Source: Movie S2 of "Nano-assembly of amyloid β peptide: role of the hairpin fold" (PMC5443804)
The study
The authors use purified synthetic peptides, with no cells, to ask how a hairpin fold affects amyloid assembly. The monomer is Aβ(14–23); the hairpin is two such units joined by a YNGK turn. They use AFM imaging, single-molecule fluorescence, AFM force spectroscopy and simulations.

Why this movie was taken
It is an example of the raw data from the tethered single-molecule assay (TAPIN) for the hairpin-hairpin pair; a companion movie shows the hairpin-monomer pair. Unlabelled hairpins are fixed to a glass coverslip by flexible PEG tethers, and hairpins labelled with the dye Cy3 are in solution. TIRF microscopy (532 nm excitation, 100x objective) detects Cy3 close to the glass, so a labelled hairpin held at the surface should give a confined bright spot. Single panel; the orange display represents Cy3 emission. The methods give a temporal resolution of 100 ms at pH 7.0 and room temperature; this clip's playback timing and scale are not stated, and no clock or scale bar is visible in the frames supplied.

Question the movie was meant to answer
Do labelled hairpins interact with tethered hairpins, and if so, how long does each interaction last?

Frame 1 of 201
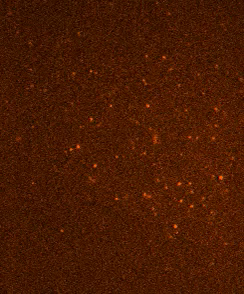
The system is a pairwise encounter between short amyloid peptides, with no cells present. Each hairpin carries two copies of Aβ(14–23), a segment containing the hydrophobic LVFFA core, folded back on each other through a YNGK turn. Unlabelled hairpins are held on the glass by flexible PEG tethers, which leave them room to reorient and meet a partner, while Cy3-labelled hairpins diffuse above. A free hairpin should cross the thin TIRF layer far faster than a 100 ms exposure and add only haze. One caught by a tethered partner stays put, so its Cy3 emission builds into a spot that lasts until the pair separates or the dye bleaches. Spot duration therefore probes the stability of the dimer, the first step of assembly.

Already in this frame, several dozen compact Cy3 spots stand out from a dim background, so labelled hairpins are being held at the surface. They are scattered individually, as expected for sparse capture sites; they are denser right of centre, where the background is also brighter, so uneven illumination probably contributes. Brightness varies, and a few signals are paired or smeared, possibly from neighbouring complexes, small oligomers or brief visits. One frame cannot separate tether-specific pairing from nonspecific sticking, nor give any lifetime.

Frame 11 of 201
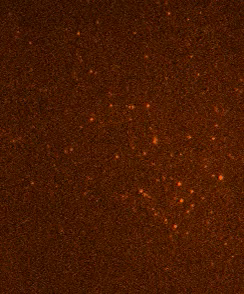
Labelled hairpins are exchanging at the surface: some stay bound throughout while others come and go within a few frames. The brightest spot and several neighbours keep Cy3 signal at the same positions throughout, fitting hairpins held in place rather than diffusing past. Isolated spots farther from this group vanish at different moments, one by the third frame and another between the sixth and eighth. Meanwhile, new signal appears beside an existing pair by the sixth frame and persists, forming a short row.

The staggered, all-over-the-field losses suggest independent single-molecule events, probably dissociation of hairpin pairs, though Cy3 bleaching or blinking would look similar. Arrivals point to fresh capture from solution, or a dark dye recovering. The elongated central patch fluctuates in brightness without leaving, so it may contain several dyes, perhaps an aggregate or close-packed complexes. The long-lived spots set only a minimum duration, and could include nonspecifically stuck peptide.

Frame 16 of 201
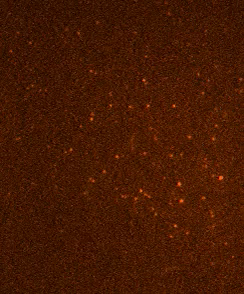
Labelled hairpins keep turning over at the surface while a core of long-lived complexes holds on. The brightest spot, its two bright neighbours and the short row retain Cy3 signal in place throughout, extending their minimum dwell. Near them, one spot lasts to frame 12 and is almost gone at 13. Two spots left of the row are established by frame 15 and persist, while other arrivals become clear only at frame 16, including an isolated one above centre, so their lifetimes are still unknown. One bright signal on the right lasts a single frame, probably a failed encounter or brief nonspecific contact.

The elongated central patch loses most of its signal between frames 11 and 12, yet a faint remnant stays at the same place through 16. Several labelled hairpins leaving almost together would fit, perhaps as one loosely attached oligomer, with some peptide left behind; independent bleaching of several dyes within one frame is less likely. With gains and losses mixed, binding appears reversible, though Cy3 blinking remains possible.

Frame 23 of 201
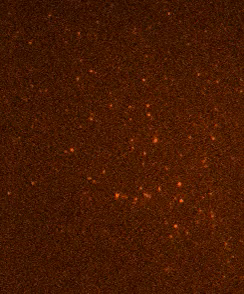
Labelled hairpins show a wide spread of dwell times, and the brightest complex so far now ends in one step. Its Cy3 signal, level since the first frame, vanishes completely at frame 17. An all-at-once loss fits a single labelled unit dissociating; because it was unusually bright, that unit could have been a small oligomer leaving whole, though bleaching of one dye is possible. The isolated spot above centre, whose lifetime was left open, is lost at about the same time after only two or three frames, a brief contact.

A hairpin appears at frame 17 just below a steady spot in the upper centre and stays there, a likely stable capture. The two bright complexes right of the short row also hold, but the row's bright upper member is lost at frame 21. Left of the row, a strong signal shows only at frame 19 and another, slightly offset, appears at 23, so these are probably separate landings nearby rather than one blinking dye. The elongated central patch rebuilds at its old site and is compact and bright by 22, as if fresh hairpins had joined the remnant or its dark dyes had recovered. Another long-held spot, left of centre, disappears only at frame 23.

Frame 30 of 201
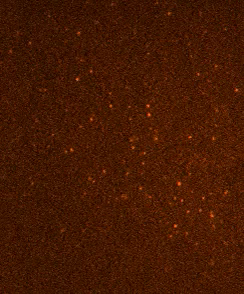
Labelled hairpins keep binding and leaving, and several complexes left open earlier now show their ends. The bright landing left of the row holds from frame 23 to 26 and is entirely gone at 27, a short visit ended by dissociation or bleaching. The elongated central patch stays bright, with a dip, to frame 27, then falls to about half and remains there, as a small cluster would if it lost part of its labelled peptide.

Of the two bright complexes right of the row, the upper holds while the lower drops to about half its brightness at frame 26 and stays at that level. It may have carried two Cy3 hairpins and lost one. The hairpin captured in the upper centre also remains beside its neighbour, supporting stable capture. Near the right edge, a faint, flickering signal strengthens over frames 25–30, too gradually for one clean landing. A brief contact below the row shows at 28, peaks at 29 and is gone next.

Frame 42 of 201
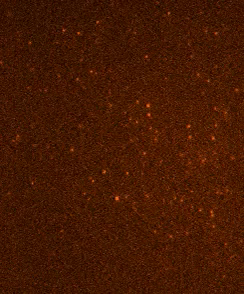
Hairpin complexes continue to turn over, and the two strongest at lower right of centre now end, each in a single step. The brighter one of the previous frame holds through frame 37 and is gone at 38. The one below it stays near full brightness through 41 and is absent at 42. All-at-once losses fit one labelled unit dissociating, or its Cy3 bleaching, rather than several hairpins leaving in turn. Other complexes end close to frame 38 too, including the left-hand one held since the start, but they are scattered over the field, so independent losses are enough to explain them.

New captures offset these losses: a strong signal lower left of centre is on from frame 41, at a place that has flashed before, and another just above a steady spot on the right appears at 42. The upper-centre pair persists, further extending its minimum dwell. Near the right side, one signal repeatedly weakens and returns at the same site, probably Cy3 blinking or rebinding. Such gaps could make one long encounter look like several short ones.

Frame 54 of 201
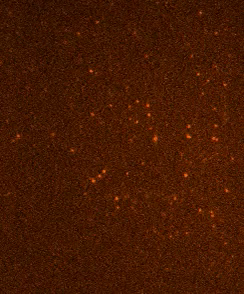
Labelled hairpins are now often being caught close to ones already held, so several single complexes become close neighbours. Between the two lower-left complexes a third hairpin appears by frame 48 and stays, making a line of three. On the right, one complex becomes a doublet by frame 48, and a steady one to its left doubles in brightness at frame 51 and holds the new level. Such a step suggests a second labelled hairpin joining within the resolution limit. Neighbouring tethers capturing separate hairpins is the simplest reading; growth beyond a dimer is possible but unresolved.

The strong lower-left signal is missing at 44, back from 45 to 47, very weak from 48 to 51, then returns in flashes. A hairpin with blinking Cy3, or repeated binding to one tethered partner, would do this. A neighbour just below it persists from frame 48.

The elongated central signal fades, then rebuilds in place into a compact peak at frame 54, so the site keeps or recaptures labelled peptide. One bright upper-right contact lasts only through frames 44 and 45, while a strong signal right of centre is new at 54, its lifetime open.

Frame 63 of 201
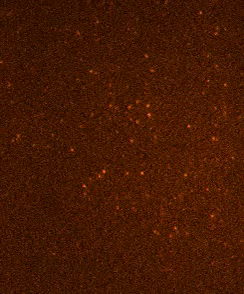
Labelled hairpins keep exchanging, and one strong complex now leaves in stages. The broadened one right of centre stays bright through frame 58, falls at 59 to the same level it had before it doubled, and is gone by 62, while its upper neighbour holds. Two labelled hairpins leaving or bleaching one after the other would explain both steps, strongly supporting the idea that it had gained a second.

The signal left open at frame 54 is much weaker at 59 but returns by 60 and remains, so its dwell includes a probable blink. In the nearby doublet, the brighter member almost vanishes for frame 55 alone and is fully back at 56, while its partner stays visible and the surrounding complexes stay bright, so a blink of that one dye fits better than lost focus. The central patch swings between compact and diffuse, then fades, perhaps as different hairpins in it go dark or leave, though this remains a guess.

A bright contact above the returning signal shows only at frame 60. A capture below centre, faint at first, strengthens through 63. In the lower-left line, the outer hairpin weakens after 57 and is lost by 63.

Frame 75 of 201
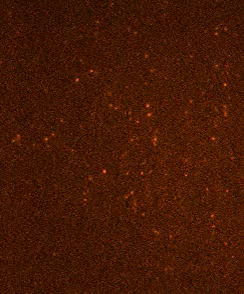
Labelled hairpins show the full range of stability in one small region: some stay bound, some leave, and one site is filled again and again. In the lower-left line, only the upper, brightest complex lasts. Its two clearest neighbours are gone by frame 65, so being close together gave no obvious protection from dissociation or bleaching.

Just below that line, Cy3 signal is strong at 65 and 66, dark at 67 and 68, strong again at the same position from 69 to 73, and lost by 75. This is the same site that came and went around frames 41–54, so it alternates between filled and dark over tens of frames. Repeated binding to one tethered partner, or one long-held hairpin with long Cy3 dark states, would both explain this, and they imply very different dwell times. A spot above it shows only at 69, probably a brief contact.

Farther left, a new capture appears by 69 and holds. The complex right of centre persists through 74 but is lost at 75, while the bright central pair stays. The elongated patch rebuilds at its old site, suggesting that some peptide stayed there or that the site repeatedly captures it.

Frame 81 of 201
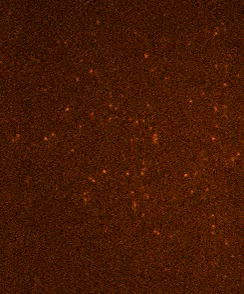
Labelled hairpins continue to separate from the surface one at a time, and the bright central pair now comes apart. The lower complex, held since frame 17, dims at 76 and is gone at 77, while the upper stays bound, dimming only at 81. Different fates so close together fit separate hairpins on neighbouring tethers more than one cohesive oligomer, though Cy3 bleaching would look the same. In the upper-left pair, the lower member also weakens early and stays faint.

The complex at right stays put throughout, as does the lower-left one apart from a dip at frame 80. To the right of centre, a steady hairpin sees two brief contacts nearby, one at 76 and another, closer, at 77, each lasting a single frame; the steady one dips at 78 and recovers, probably a blink. Left of centre in the upper field, a new capture appears at 79 and is still held at 81.

The elongated patch keeps shifting between diffuse and compact within one narrow strip, fitting peptide retained or recaptured there better than repeated departure.

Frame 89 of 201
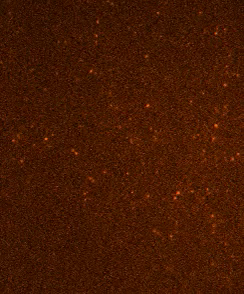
Labelled hairpins are still exchanging at the surface, and one site shows how hard it is to tell return from recovery. The lower member of the close pair in the lower right is bright at frame 84, flickers weakly through 88, and is clear again at 89, when a brighter neighbour appears. Intermittent Cy3 emission from one held hairpin fits this flicker at least as well as rebinding; the neighbour's lifetime is still open.

Above the steady complex at right, a faint signal present for many frames reaches about twice its brightness by 86 and holds through 89, probably a second hairpin caught there or a stable replacement. The upper-left capture of frame 79 ends at 83, after only four frames. Farther down, a long-held complex left of centre gains a neighbour at 82, and the two remain together. The steady complex right of centre weakens after 85 and is absent at 89, while a strong lower-left complex drops to a trace at 84. The upper-centre complex, dim at 81, is fully bright again, so it had not left.

The elongated patch is compact at 86 but nearly gone by 88. Its earlier recoveries mean this could be another dark interval rather than final departure.

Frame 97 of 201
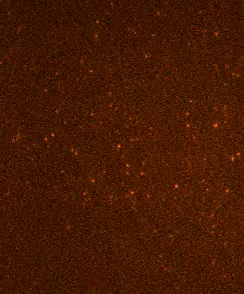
Labelled hairpins now crowd several neighbouring sites in the lower right, yet each complex keeps its own schedule. The bright neighbour left open at frame 89 holds through 93 and is lost by 94. A hairpin just above it appears at 90, is dark at 92, and returns from 93 to 97; another below is caught by 92, held through 96, and gone at 97. At frame 93 these are resolved as separate spots in one column, so they are probably held by different tethers rather than forming one growing oligomer. The original lower member keeps flickering weakly at its site.

Two of the longest-held complexes now end. The steady right-hand one, present since the first frame, dims at 90 and is gone at 91, while the hairpin captured just above it stays bright to 97. The upper-central complex, also there from the start, holds to 95 and is gone at 96. Dissociation or bleaching would explain either. Below centre, one capture strengthens by 92 and lasts to 97, while new hairpins appear around the centre at 96 and 97. To the left of the bright right-hand capture, another holds from 95.

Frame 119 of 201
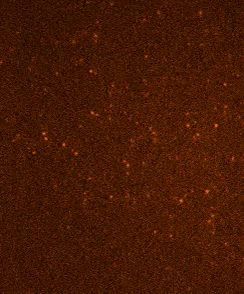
Labelled hairpins keep exchanging while a few complexes stay bound, and some neighbours take turns. The bright right-hand complex and the one to its left both keep their Cy3 signal throughout. Just below them a doublet forms when a hairpin lands at frame 99 above one already present: the lower member is seen through 115 and is weaker by 119, while the upper is lost after 102, flickers briefly around 116 and is bright at 119. Rebinding to one tether or a long Cy3 dark state would both explain this.

On the left, a hairpin is caught beside an existing complex at 102 and stays, and another joins the short central column by 108 and holds; both are probably stable captures. The bright complexes near the centre and lower right are gone by 101, and the capture below centre weakens after 111 and is lost at 119. A very strong contact lasts only for frame 112, at the same lower-left site that was filled repeatedly earlier, so that site can still bind after a long dark period.

The elongated patch, almost dark at 97, flares from 99 to 103, then persists dimly, now strongest in its upper part. A second binding position close to the first would explain this better than one moving particle.

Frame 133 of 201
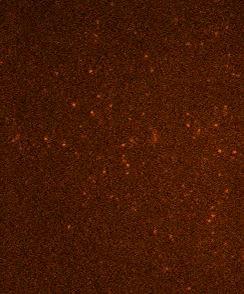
Labelled hairpins keep exchanging, and one landing weakens in stages rather than leaving at once. A very bright Cy3 signal right of centre fills frame 124 only, drops to less than half at the same site from 125 to 129, and is absent at 130. A small preformed oligomer losing labelled hairpins, or several dyes bleaching in turn, would fit; a single bound hairpin with fluctuating emission remains possible.

The two bright right-hand complexes stay bound, the outer one dimmer from 132. In the doublet below them, signal passes from the upper to the lower site by 126; at 132 a hairpin lands slightly above the old upper position, so at least three close sites there can hold one. In the lower right, a hairpin lands at 119, stays bright through 127, falls to a faint, flickering level at 128 and is lost by 132. On the left, the upper member of a close pair is gone at 120 while its partner holds.

The elongated patch nearly disappears at 126 and its upper part is bright again at 127, consistent with a binding position that keeps or quickly recaptures peptide. Two neighbouring captures at far right appear at 132 and 133, and one at upper left at 133, their dwell times unknown.

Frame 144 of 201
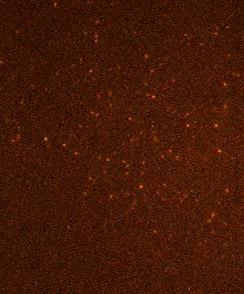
Labelled hairpins caught in this interval separate into brief and lasting contacts. Well above the elongated patch, a hairpin is bound by frame 135 and stays through 144; a neighbour brightens beside it at 140 and then flickers, so two nearby tethers are probably occupied. Below centre, another capture appears at 137 and remains in place to 144. By contrast, the hairpin that landed above the right-hand doublet at 132 disappears for frame 134, returns, brightens at 138 and 139, and is gone at 140, a dwell of about eight frames with one blink or exchange. In the lower right, a contact is bright only at 139, probably a failed encounter.

Of the two far-right captures left open at frame 133, the outer lasts that single frame while the inner holds through 144. Their different fates fit independent pairs, though Cy3 bleaching could have ended the shorter signal. The two bright right-hand complexes also persist, extending their minimum dwell.

The elongated patch is compact in its upper part from 135 to 138, nearly disappears at 139, then returns faintly, still fitting peptide retained or recaptured at fixed positions.

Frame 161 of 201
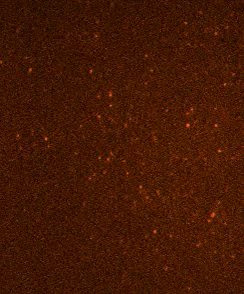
Labelled hairpins keep exchanging around a core of complexes that have now outlasted many shorter visits. Of the two bright right-hand complexes, the outer falls to little more than half at frame 157 and recovers only in part, while the inner holds and is brighter at 161. The close lower-right pair and a complex below it also persist, and the pair's upper member brightens by about half at 147 and keeps the new level, perhaps from an added hairpin. The far-right capture of 132 vanishes for frame 145 alone and returns at its site, a probable Cy3 blink.

Above the elongated patch, the hairpin held since frame 135 is gone at 146, while its neighbour remains visible to 159, supporting two independently occupied tethers. The capture below centre endures but is dimmer from 150. On the left, one long-held complex lasts to 159 and is lost at 160, through dissociation or bleaching, while the brighter one beside it stays. A hairpin caught at upper left by 155 remains at 161; another below it shows only from 153 to 155, a short contact.

The elongated patch sharpens and brightens from 155 to 158, then fades at 161, with no lasting gain in signal.

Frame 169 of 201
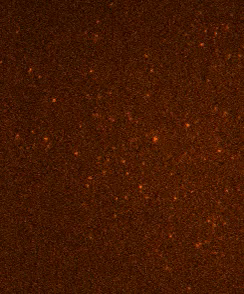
Labelled hairpins keep exchanging, and the lower-right pair shows one complex losing signal in steps. Its upper member, which had brightened by frame 161, drops sharply at 162, stays visible at a lower level through 168, and is only a trace at 169. An extra labelled hairpin leaving before the original would explain this better than a less quenched dye, though successive Cy3 bleaching would look the same.

To the right, three complexes part ways: two hold throughout, while the upper outer one, bright since frame 86 and already partly dimmed, weakens at 164 and is lost by 166. Below centre, the steady complex persists, and a hairpin caught to its right by 165 remains at 169. Another, caught on the left by 166, also stays. A contact just below the steady complex is bright only at 164, probably a brief encounter. In the lower part of the field, a complex that had been steady turns dark at 165, recovers, and is dark again from 168, either blinking or exchanging.

The elongated patch stays diffuse through 168, then becomes compact and bright within one frame, in its lower part. Fresh capture at that position would fit, as would retained peptide moving closer to the glass.

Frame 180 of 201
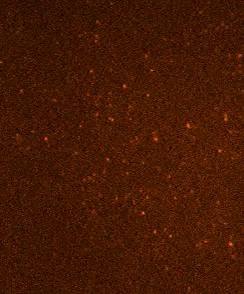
Labelled hairpins keep exchanging, and the steady complex below centre, held through many earlier frames, now reaches its end. Its Cy3 signal remains through frame 176 and is gone at 177, through dissociation or bleaching. The hairpin caught to its right lasts longer, weakening only at 180. Farther below, the complex that had gone dark is back at its site from frame 170 and stays at its former brightness; a Cy3 dark state or a new hairpin on the same tether would both do this.

In the upper centre, two hairpins land near each other by 173 but have different fates: one is lost at 177, while the other holds through 180. This again points to independent pairing at separate tethers. At upper left, the hairpin held since about 155 ends at 174. Of the two remaining steady right-hand complexes, the lower dims around 175 and recovers, so it has probably blinked rather than left. Two bright arrivals are new at 180, one below centre and one at lower right, their dwell times open.

The elongated patch stays bright, mostly in its lower part, while its extent varies. Two close binding sites filling unequally would fit; mobile peptide could contribute.

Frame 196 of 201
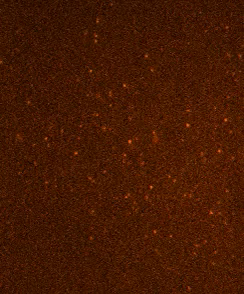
Labelled hairpins are still exchanging near the end of the record, and the two arrivals left open at frame 180 have very different dwell times. The one below centre is gone at 181, a contact of a single frame. The brighter one at lower right stays at a level brightness through 188 and vanishes completely at 189. Its single-step loss fits one labelled unit dissociating, or its Cy3 bleaching.

Just left of the elongated patch, a hairpin is caught at 183 and stays at its site through 196, probably a stable capture. A landing beside the upper of the two steady right-hand complexes is brightest at 188, with weaker signal beside it in the frames before and after, a brief visit, while both of those complexes persist. Two more captures, below centre and at lower right, build up over frames 194–195 and are still held at 196, so their lifetimes are unknown.

The elongated patch now often shows a compact upper spot above a diffuse lower part, and the lower part alone sharpens at 193. This strengthens the case for two close binding sites, though mobile peptide could still contribute. Spots come and go without obvious growth in number or size, consistent with reversible pairing.

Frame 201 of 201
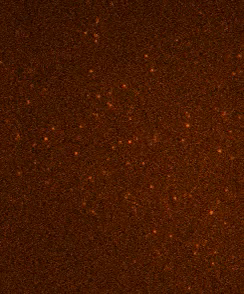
Labelled hairpins are still landing and leaving as the record ends, and one break shows why dwell times need care. The bright complex just left of the elongated patch nearly vanishes at frame 197, leaving a faint smear, then returns at its site from 198 to 201. A Cy3 blink or brief movement is likelier than loss and immediate rebinding, so it probably counts as one long encounter.

The lower-right capture left open at 196 lasts to the end. Two signals return to sites that held hairpins earlier: one on the left shows again only at 197 and 198, while one between centre and lower right, dark since 192, is bright from 198 to 201. Tethers that are filled again after such gaps are expected if partners leave and new ones arrive, but long Cy3 dark states would look the same. Both steady right-hand complexes also hold. The elongated patch brightens into a compact form at 199, then drops to a trace, its cause still unresolved.

Overall, hairpins are held reversibly for very different times, without obvious progressive growth. Complexes still bound give only minimum lifetimes, and this clip alone cannot exclude nonspecific sticking or bleaching.

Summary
The assay follows single encounters between amyloid hairpins: unlabelled hairpins are tethered to glass by PEG, and Cy3-labelled ones arrive from solution. A labelled hairpin held at the surface gives a spot whose duration approximates the encounter, unless Cy3 blinks or bleaches. About 70–85 spots are present in any frame, and this number hardly changes, because arrivals balance losses at roughly three each per four frames. Of the clear spots at the start, about 63% of sites still carry signal after 25 frames and 36% after about 100. Some contacts last one frame (12, 60, 141); others last more than 100, such as the left-hand complex on from frame 68 to 201 without a dark gap. Neighbouring spots usually end independently (the upper-centre pair at 77 and 96; two landings near 173), as expected for separate tethers. Many bright spots vanish in a single step (17, 27, 189), while some fall in stages (59–62, 124–130, 162–169). No progressive growth is evident. At 100 ms per frame the record would span about 20 s, but this timing is not confirmed for the clip.

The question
Largely yes for the first part. Labelled hairpins are repeatedly held at the surface and lost, which fits reversible hairpin–hairpin pairing. Clear examples are the one-frame visit at 60, the landing on from 23 to 26, the arrival around 180 lost at 189, and complexes still bound at 201. Apparent dwell times run from one frame to more than 100, or about 0.1 s to over 10 s if each frame is 100 ms. Amyloid dimers are reported to live for seconds (PMC7193107). Spots present at frame 1 or 201 give only minimum times. The paper's bleaching-test movie helps: its spots cover a similar brightness range, yet essentially none are lost or gained in 200 frames, and short dark gaps are several times rarer. If its illumination matches, which is not stated, most losses here are dissociation rather than bleaching. The clip has no tether-free control, and Aβ(14–23) can itself assemble on a surface (PMC5372363), so it cannot prove that every spot is a specific pair. In the companion hairpin–monomer movie the spot number falls by about 40%, instead of staying level, but one movie of each cannot establish a difference in stability.

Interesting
1. A few sites carry signal in nearly all 201 frames, including two in the upper field, amid rapid turnover. They could be unusually stable pairs, continuously refilled sites or stuck peptide. The persistence is clear, its cause is not. Tether-free surfaces would help separate these.

2. Some sites are filled again after dark gaps. One lower-left site is on at frames 1–6, 19, 41–47, 65–73, 112 and 189–190. In the second half, about 22% of new spots land where a spot had been before, against roughly 8% expected by chance, so tethers are probably revisited; Cy3 dark states remain possible. Raising the labelled-hairpin concentration should shorten rebinding gaps but not dark states.

3. One right-hand complex doubles in brightness at frame 51, returns to its former level at 59 and is dark by 62, as expected if a second labelled hairpin joined and left. The elongated patch never leaves its narrow strip and lights up mainly at two fixed positions, whose signals rise and fall independently, so close binding sites are likelier than one drifting oligomer. My confidence is moderate. Step counting with known dye stoichiometry and super-resolution localisation would test both.

